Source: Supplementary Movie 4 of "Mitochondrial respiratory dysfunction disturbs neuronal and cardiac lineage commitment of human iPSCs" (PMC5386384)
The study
The authors ask whether and how defects in mitochondrial DNA (mtDNA) affect differentiation of human cells into neurons and heart muscle cells. They use patient-derived iPSC lines carrying different proportions of the m.3243A>G mutation, and also SH-SY5Y human neuroblastoma cells with normal mtDNA (WT) or depleted of mtDNA by ethidium bromide (ρ0).

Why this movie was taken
It is one of a pair of live recordings of SH-SY5Y cells in neuron induction medium (BDNF, GDNF, NGF, dbcAMP, ascorbic acid, plus uridine) on a Geltrex coating. By the order of the legend this is the WT line, the control for the ρ0 line in Movie 5; no label in the frames confirms it. Single greyscale transmitted-light view, apparently phase contrast, with no fluorescent marker. The methods state imaging from day 4 to day 8 of differentiation, one image every 30 min; the file has 382 frames, about twice what that implies, so the true frame interval is unsure. No clock or scale bar is printed.

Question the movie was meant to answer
How do the shape, number and survival of SH-SY5Y cells with normal mtDNA change, if at all, during neuronal induction?

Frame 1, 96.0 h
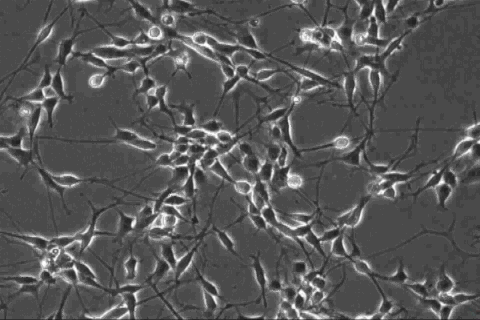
SH-SY5Y neuroblastoma cells are sympathoadrenal-lineage tumour cells that still divide but can be pushed toward a neuron-like state. Here BDNF, GDNF and NGF can signal through their receptors, where the cells express them, while dbcAMP drives the cAMP pathway. In other work these signals promote survival and rebuild actin and microtubules into neurites, usually while slowing division. Geltrex supplies the laminin-rich surface that neurites grip. Mitochondria with intact mtDNA would supply respiratory ATP and support nucleotide synthesis; the added uridine covers the pyrimidine need of cells lacking respiration, so both lines can share one medium. The recording asks whether cells presumed to be WT extend neurites, multiply or die over the coming days.

By about day 4 the population is already well into a neuron-like shape. Most cells have compact spindle or triangular bodies and send out thin processes, some several body lengths long and a few branched, that cross open substrate to reach neighbours. The cells also gather into clusters and chains linked by these processes, leaving bare matrix between. A few are rounded and phase-bright; they may be entering mitosis, detaching or dying, which one frame cannot separate. Most remain spread and attached, so the culture looks viable, though shape alone does not prove neuronal identity.

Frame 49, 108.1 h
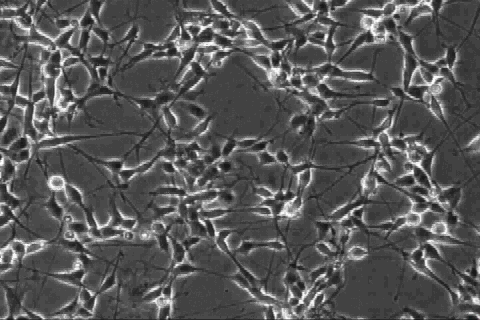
The cells keep migrating and rewiring their contacts, so the network stays motile rather than settling into fixed neuronal positions. The compact central cluster loosens; cells gather into a dense chain, which later shifts and thins as a wide patch of bare matrix opens beside it. Cells meanwhile occupy much of the open substrate at the flanks. This probably reflects actomyosin-driven movement along Geltrex and neighbouring processes, with neurite tension and cell adhesion drawing bodies into bundles.

The field looks more crowded, fitting continued proliferation in a population that has not fully left the cell cycle, though immigration could contribute and no division can be followed to completion here. Rounded, bright cells recur in different places without accumulating. Some are probably mitotic, while the few small bright bodies could be dying cells or fragments. Most cells remain attached and spindle-shaped with long processes, so survival looks good; neurites persist but show no clear net lengthening.

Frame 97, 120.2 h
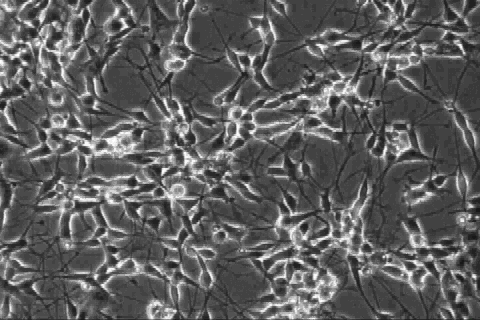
The population becomes denser while keeping its neuron-like shape, so growth-factor and cAMP signalling probably has not stopped division in every cell. Bare matrix falls from roughly a quarter of the field to about an eighth. Proliferation best fits the rising number of cell bodies, though migration into the field also contributes. Cells close the bare patch beside the upper central chain within a few hours, while other gaps open and shift, so adhesion to the matrix remains dynamic.

On the left, thin branched processes already cross an open gap before cell bodies crowd into it and line up in parallel bundles. The neurites may act as tracks or tension cables for the bodies, but their arriving first does not prove guidance. At the rim of a left-hand gap, two rounded cells stand pressed together at 113.1 h and are gone as a pair half an hour later; they may be fresh daughters, although a single rounded mother was not caught.

Cells pile into thicker, phase-bright aggregates, notably low in the field right of centre, suggesting cell–cell adhesion increasingly competes with matrix attachment. Some cells there may be dying, but isolated rounded cells still come and go without widespread detachment, arguing against mass death.

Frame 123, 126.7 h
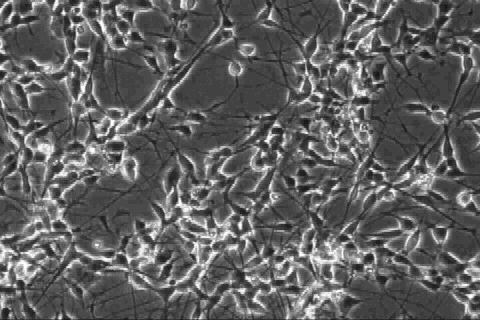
The cells reorganise from a fairly even mesh into dense cords and clusters around larger clearings, as if cell–cell adhesion and contractile pull are now outcompeting matrix spreading. On the left, the parallel bundles described earlier dissolve, so they were transient. Cell bodies there withdraw to the rim of a widening patch of matrix, yet thin neurites still span it, which fits bodies moving along or being drawn by their processes rather than mass detachment.

Above this clearing, cells and processes merge by about 125.7 h into a long, straight cable whose lower end then swings sideways. Its straightness suggests tension, probably from actomyosin, though force is not measured.

Two rounded, bright cells stand in the upper gap by 126.7 h. One has stayed round since about 123.7 h without dividing, much longer than the roughly 45 min that mitosis averages in mammalian lines (PMC5077699), so loosened adhesion is likelier than mitosis. The other was a triangular, process-bearing cell at 124.7 h and rounds up from 125.2 h while still attached to a thin process, so a neurite-bearing cell can round without letting go. Most cells remain attached with neurites, so survival still looks good; clustering makes any further proliferation hard to judge.

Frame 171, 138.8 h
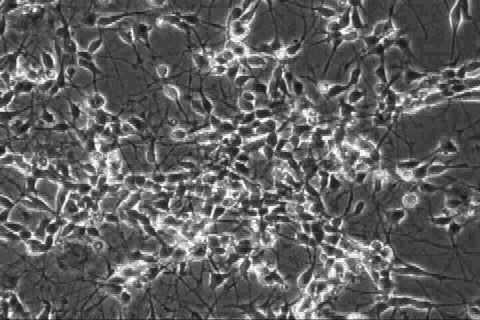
The cells keep remodelling their contacts, and the central population packs into a broad, dense sheet, so tension and adhesion have not locked the network into place. The straight cable is gone within about two hours, as its cells redistribute. A compact, phase-bright cluster forms low in the centre by 130.8 h, then opens into radiating cells by 132.8 h. This reversibility weakens my earlier suggestion that cell–cell adhesion was steadily winning over matrix attachment.

From about 134.8 h, cell bodies close much of the central and left-hand clearings. Inward migration probably explains much of this crowding, since space opens at the lower edge and far right; division may add cells. Where bodies thin out at lower left, a fine neurite mesh remains on the matrix, so processes stay anchored as bodies move. At upper right, cells align into a new thick bundle beside a clearing, probably under tension.

Rounded cells meet different fates. In the upper gap, the one still attached to a process respreads into a spindle by about 128.3 h without dividing. Further left, another stays rounded and grainy from 128.8 h, becomes two touching balls at 131.3 h and a cluster of small bleb-like bodies at 131.8 h, which fits apoptotic break-up better than division. Such cells remain few, so there is no sign of mass death.

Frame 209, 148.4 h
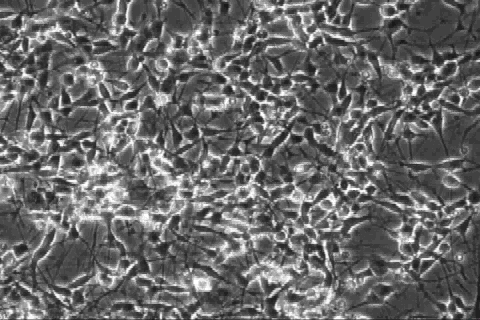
The packed central sheet loosens and its cells spread back across the matrix, another sign that clustering here is reversible. At 140.3 h the sheet and the upper-left clearing are still distinct. Cells narrow that clearing gradually, mostly from about 144 h, and by 146.9 h they have filled most of it and form a nearly even mesh with smaller gaps. The upper-right bundle also breaks up into a looser network, so its adhesions and probable tension were temporary.

Division now has direct support. At upper centre, a round, bright cell at 139.3 h has become two cells pressed together by 139.8 h, and the pair flattens from 140.3 h and merges with its neighbours. That sequence and speed fit mitosis and cytokinesis, although chromosomes cannot be seen. Outward migration explains the thinning centre, while bare matrix falls from about 11% to 3–4% of the field, so added cells probably contribute to the crowding; some may also enter from outside.

Death occurs too. Right of centre, a shrunken body made of several bright vesicles lies from about 139.3 to 142.4 h and is then gone, as apoptotic remains would be. By 148.4 h cells are piling up again on the left, above a clearing still crossed by neurites. Rounded cells have not accumulated, so most of the population still appears viable, neurite-bearing and motile.

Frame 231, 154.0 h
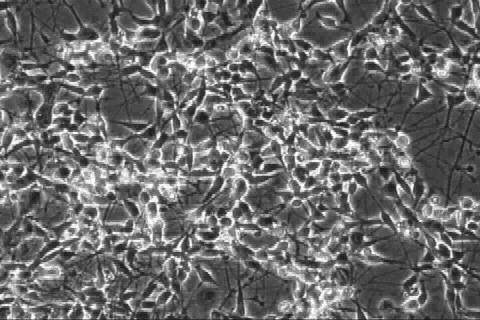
The cells are again trading one clearing for another. Those around the lower-left gap move in and largely fill it by 154.0 h, while the pile-up above it spreads into a looser band. Meanwhile a new clearing opens in the upper left by about 152 h and persists, edged by stretched cells, which fits adhesion and contractile tension around its rim.

At the right, cell bodies withdraw toward the central network and a large patch of matrix is exposed by 154.0 h. Long, fine neurites still cross it, so processes remain anchored as the bodies leave.

Rounded, bright cells are more conspicuous here: three lie in the open area at 149.4 h, and small groups border it by 152.9–154.0 h. One of the three stays round and shifts about the gap for roughly four hours, until about 153 h. Mitosis in mammalian lines averages about 45 min (PMC5077699), so this cell is more probably loosened or unwell than dividing. Close pairs at the rim by 153.4 h could be daughters, but small dark bodies beside them suggest fragmentation instead. These cells stay local, and most of the population remains attached and neurite-bearing, so this is not mass death.

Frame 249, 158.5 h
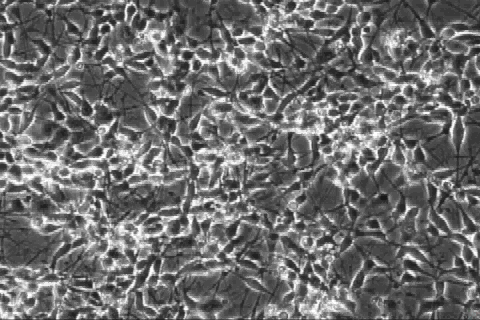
The cells move back onto matrix they had just vacated, so the large right-hand clearing was a temporary retreat. By 157.0 h cells and processes divide it, and by 158.5 h mainly a smaller gap remains near the edge, where a spindle-shaped body sits in line with a long process. The neurites left behind may have provided anchorage or a track for this return, though guidance is not shown.

The upper-left clearing behaves differently: elongated cells and processes reach across it at 155.5 h, yet it is open again by 157.0 h, with a changing outline and branched neurites inside. Another neurite-covered gap opens at lower left, probably as bodies pull toward neighbouring clusters.

The bright aggregate low and right of centre persists, so some cell–cell adhesion outlasts the surrounding turnover. At the inner rim of the right clearing the rounded pair is gone, and a row of three or four small, dark, round bodies lies there from about 155.0 to 156.5 h. These look like the remains of at least one dying cell; the other rounded cells may have respread or detached. The rest of the population stays dense, attached and neurite-bearing, without clear net growth or loss.

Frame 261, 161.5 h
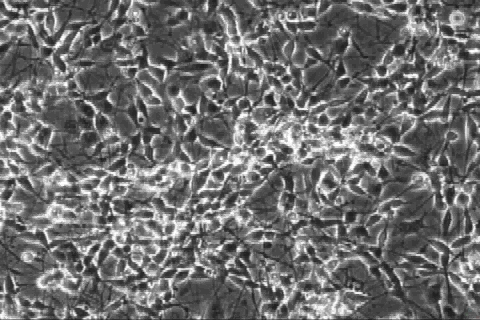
The cells keep exchanging occupied and open matrix, so at this density the network is still fluid. Around the lower-left gap, spindle-shaped bodies advance from its inner rim from 159.0 h and break it up by about 160 h. Neurites already lay across that matrix, again fitting anchorage or tracks for returning bodies. The upper-left clearing also divides into smaller gaps, while a new one opens at upper right by 160.0 h and persists, crossed by thin processes. Elongated cells enter the smaller right-hand gap, continuing the return noted earlier.

Near the lower-left gap, a rounded, bright cell stays from 159.0 to 160.0 h and is no longer distinct by 161.0 h. That brief rounding could be mitosis, but no daughters are resolved, and detachment or respreading remains possible.

The thick central band and the aggregate low and right of centre persist while their surroundings turn over, probably because cell–cell adhesion is stronger there. Rounded cells do not accumulate, so there is still no sign of widespread death.

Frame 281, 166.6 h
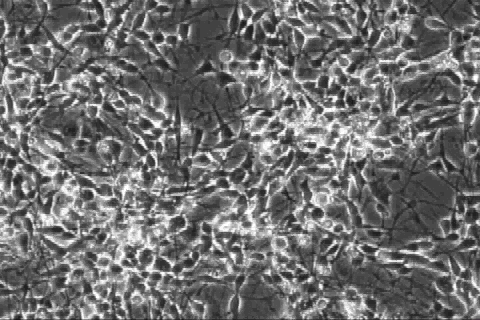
The cells continue to swap open matrix between sites. In the upper centre, bodies part from about 164.8 h and leave a widening clearing by 166.6 h, while cells to its left line up in slanting, parallel files. A second large gap opens on the right, bordered below by another aligned bundle. Both fit contractile pull toward neighbouring groups. Branched neurites remain across them, so processes stay anchored as bodies leave. Meanwhile, cells divide the upper-right gap by 164.0 h and then fill it, so local retreat need not mean cell loss.

The aggregate low and right of centre, which I described as persistent, shrinks and loosens from about 165.8 h, so its adhesion is also reversible. The central band endures.

A rounded, bright cell sits by the upper clearing from 164.8 to 166.6 h, if it is the same cell. Without visible daughters, mitotic delay, loosening or early death all remain possible. Most cells stay attached and neurite-bearing, with no clear net change in number.

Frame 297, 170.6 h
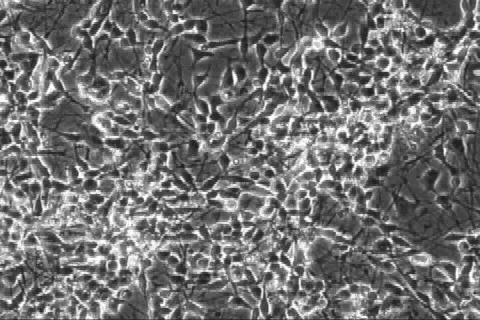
The cells close the upper-centre clearing in about four hours, and its path shows how gaps travel through this network. Bodies enter its upper part from about 167.8 h while others leave its lower right edge, so by 169.3 h the open matrix has become a rounded gap nearer the centre, still crossed by neurites. Elongated cells and processes then cover most of it by 170.6 h. Exchange at opposite rims, probably through local shifts in traction and cell–cell adhesion, explains this without cell loss.

Cells also move into the right-hand gap by 169.8 h, though it stays largely open, and the bundle below it loosens. The slanting files at left give way to clusters around smaller gaps. The dense central band persists.

The rounded cell beside the upper clearing cannot be followed, so its fate stays unknown. A few small bright bodies near the closed gap by 170.6 h could be dying cells or fragments, but most cells remain attached with neurites.

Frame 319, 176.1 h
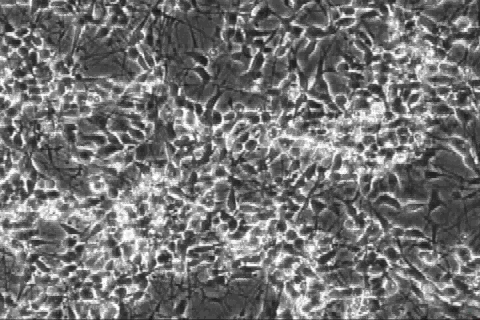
The cells briefly clear a small gap in the crowded centre and refill it within about three hours, so even the dense part of the network still turns over. One slender cell or process spans the gap, straight and probably under tension, from 173.4 to 175.1 h, with branches at its upper end by 174.4 h. By 176.1 h neighbours have closed in and only a short, tapered body remains distinct near its lower end. Retraction or movement of the body along its process would fit, but overlap by other cells could also hide the rest.

Below, cells vacate a patch from about 171.6 h; it widens and persists, still carrying branched neurites. Long neurites likewise span the upper clearings from 174.4 h, again fitting anchored processes left by departing bodies. Elongated cells meanwhile narrow the right-hand gap from its upper and inner rims.

A rounded, bright cell below that gap loses its closed outline from about 172.1 h, becomes crescent-shaped by 173.1 h and is no longer distinct by 173.6 h. Gradual flattening would fit respreading, with no daughters seen, but its fate is not certain. The dense aggregates could conceal some dying cells, but there is no widespread detachment.

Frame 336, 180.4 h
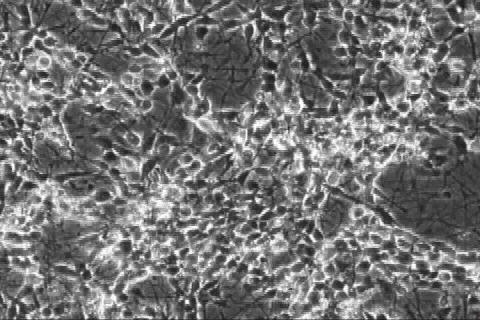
The cells pull back from the right-hand gap again, reversing the narrowing I described last time. The branched body inside it is no longer distinct by 176.9 h, and the clearing then widens and persists to 180.4 h, still carrying thin neurites. Along its lower rim, elongated cells line up from 176.9 h in a slanting, straight cable. This fits actomyosin tension between neighbouring groups, though force is not measured.

Cells also leave a patch at upper centre by 176.9 h, exposing a branched neurite mesh. A central gap opens at the same time but is refilled by about 178.9 h, and elongated bodies enter and subdivide the lower clearing from 177.6 h. By 180.4 h the lower centre is packed with small, compact bodies, probably because cells displaced from the clearings crowd inward; division could add to it.

One bright, rounded cell there stays put from 178.1 to 179.7 h and then is no longer distinct. Mitosis or death remain possible, but no daughters are resolved and rounding is not spreading.

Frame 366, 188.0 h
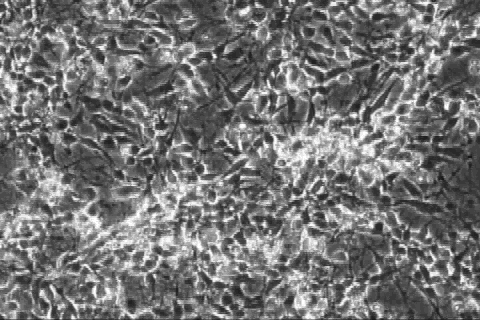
The cells reoccupy the right-hand clearing, again reversing a retreat. It narrows only modestly until 186.7 h, then elongated bodies and processes cover most of it by 188.0 h, leaving a strip at the far right. The slanting cable along its lower rim loses definition by about 182.9 h, so its probable tension had already been released or redistributed before the main refilling.

At upper centre, cells narrow the clearing from 181.7 h, and long processes and spindle-shaped bodies subdivide it by 185.4 h, fitting migration across an existing neurite mesh. A gap to its lower left likewise fills by then. In that gap a cell is rounded from 180.7 to 181.7 h, looks like a touching pair at 182.2 h, and two small adjacent bodies lie there by 183.7 h. This could be a division, though crowding prevents certainty. Meanwhile, cells vacate a lower-left patch that later shrinks, and a neurite-covered gap at lower right that persists.

The dense band endures as a slanting, phase-bright ridge, where overlap could hide divisions or deaths. With several clearings smaller at once, continued division may be adding cells, but spreading or immigration could do the same. Rounded cells do not accumulate.

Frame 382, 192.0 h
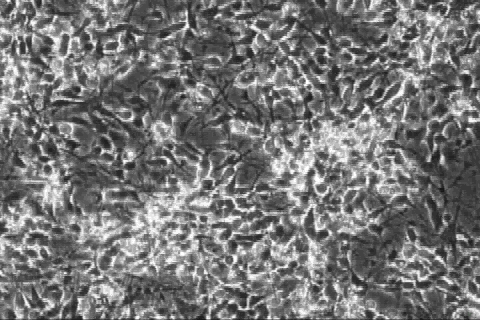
The cells end the recording still dividing space between dense aggregates and open matrix. On the right, bodies that had lined up in slanting files leave the matrix below the central ridge, and by 190.0 h a neurite-crossed clearing has opened there. Elongated cells partly reoccupy it by 192.0 h, while the far-right strip stays open. Above the ridge, a row of short, straight processes bridges to neighbouring cells from about 189.2 to 191.2 h, probably as struts under tension, before bodies crowd in among them. The straight bundle at lower left blends into a broader aggregate by about 190 h, and the ridge spreads downward, fitting redistributed cell–cell adhesion.

Compared with day 4, bare matrix has fallen from about 40% of the field to a few percent, yet the population is still attached, neurite-bearing and motile. Sustained crowding best fits continued proliferation with good overall survival, supported by the likely division seen earlier, although immigration contributes, a few cells have broken up, and deaths inside aggregates could be hidden. These presumed WT cells therefore keep a neuron-like shape without visibly settling into a stable, postmitotic network; shape alone cannot show how mature they are.

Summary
SH-SY5Y neuroblastoma cells combine neurite-bearing shape with motility and probably continued division, on a laminin-rich matrix under neurotrophin and cAMP signals. The movie holds about 191 distinct images, which matches the stated day 4–8 at one every 30 min, so the times can be trusted. At 96 h, spindle-shaped cells with long, thin, sometimes branched processes already form a sparse network of clusters and chains. By 120 h the cells are much denser. They then repeatedly gather into cords and aggregates and disperse again: clearings open around 126 h, a dense central sheet forms by 139 h and has loosened by 148 h. From 149 h to the end, cells vacate and reoccupy patches within hours, commonly leaving neurites across the exposed matrix. Shifting adhesion and actomyosin tension could drive this turnover. By 176–192 h the cells crowd most of the field and overlap in thick aggregates. Rounded cells appear throughout without accumulating, and the network never visibly settles.

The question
The movie answers this partly. Crowding clearly rises: bare matrix falls from about 42% of the field at 96 h to 12% at 120 h, stays near 11% until 138 h, then drops to 3–5% around 145–150 h and 1–3% at the end. Proliferation is the best explanation: at 139.3–140.3 h a rounded cell becomes a touching pair that flattens, and less certain cases occur near 113 and 182 h. Immigration also contributes, and crowding prevents a division rate. Survival looks good overall, with no mass detachment, but it is not complete: one rounded cell breaks into bleb-like bodies at 131.8 h, similar remains lie at 139–142 and 155–156.5 h, and aggregates could hide more. Rounding alone is a poor sign of mitosis, since one rounded cell respreads undivided by 128.3 h and others stay round for three to four hours. Cells are neuron-like from the first frame; neurites persist, visible in clearings at 158 and 176 h, but net lengthening or maturation cannot be judged. The paired recording, ρ0 by legend order, starts denser, with about 17% bare matrix. It fills in until about 132 h, then reopens to about 24% while granular, phase-bright clumps accumulate. That contrast fits the presumed line identities and better survival or growth with normal mtDNA, but it is one field each, with unequal starting density and no markers.

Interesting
1. Neurites often remain on matrix that bodies leave (127, 154, 176 h), and bodies later return. They could act as anchors or tracks. Persistence is clear; guidance is a guess. Sparse membrane and nuclear labels would show whether bodies follow existing neurites; laser cutting would test whether they need them.

2. Clearings open, close and sometimes shift across the network, notably at 165–171 h. Competition between cell–cell adhesion and matrix traction could explain this. I am confident of the turnover, not the mechanism. Traction-force microscopy, with blebbistatin or N-cadherin blockade, would test it.

3. Crowding increases while neuron-like shape persists, so morphological differentiation may be uncoupled from cell-cycle exit, or a less differentiated subpopulation may expand. Confidence in growth is good and in either explanation low, because the likely dividing cell could not be traced to a neurite-bearing mother. Lineage tracking with a nuclear reporter, plus EdU, Ki67 and βIII-tubulin staining, would show whether neurite-bearing cells divide.

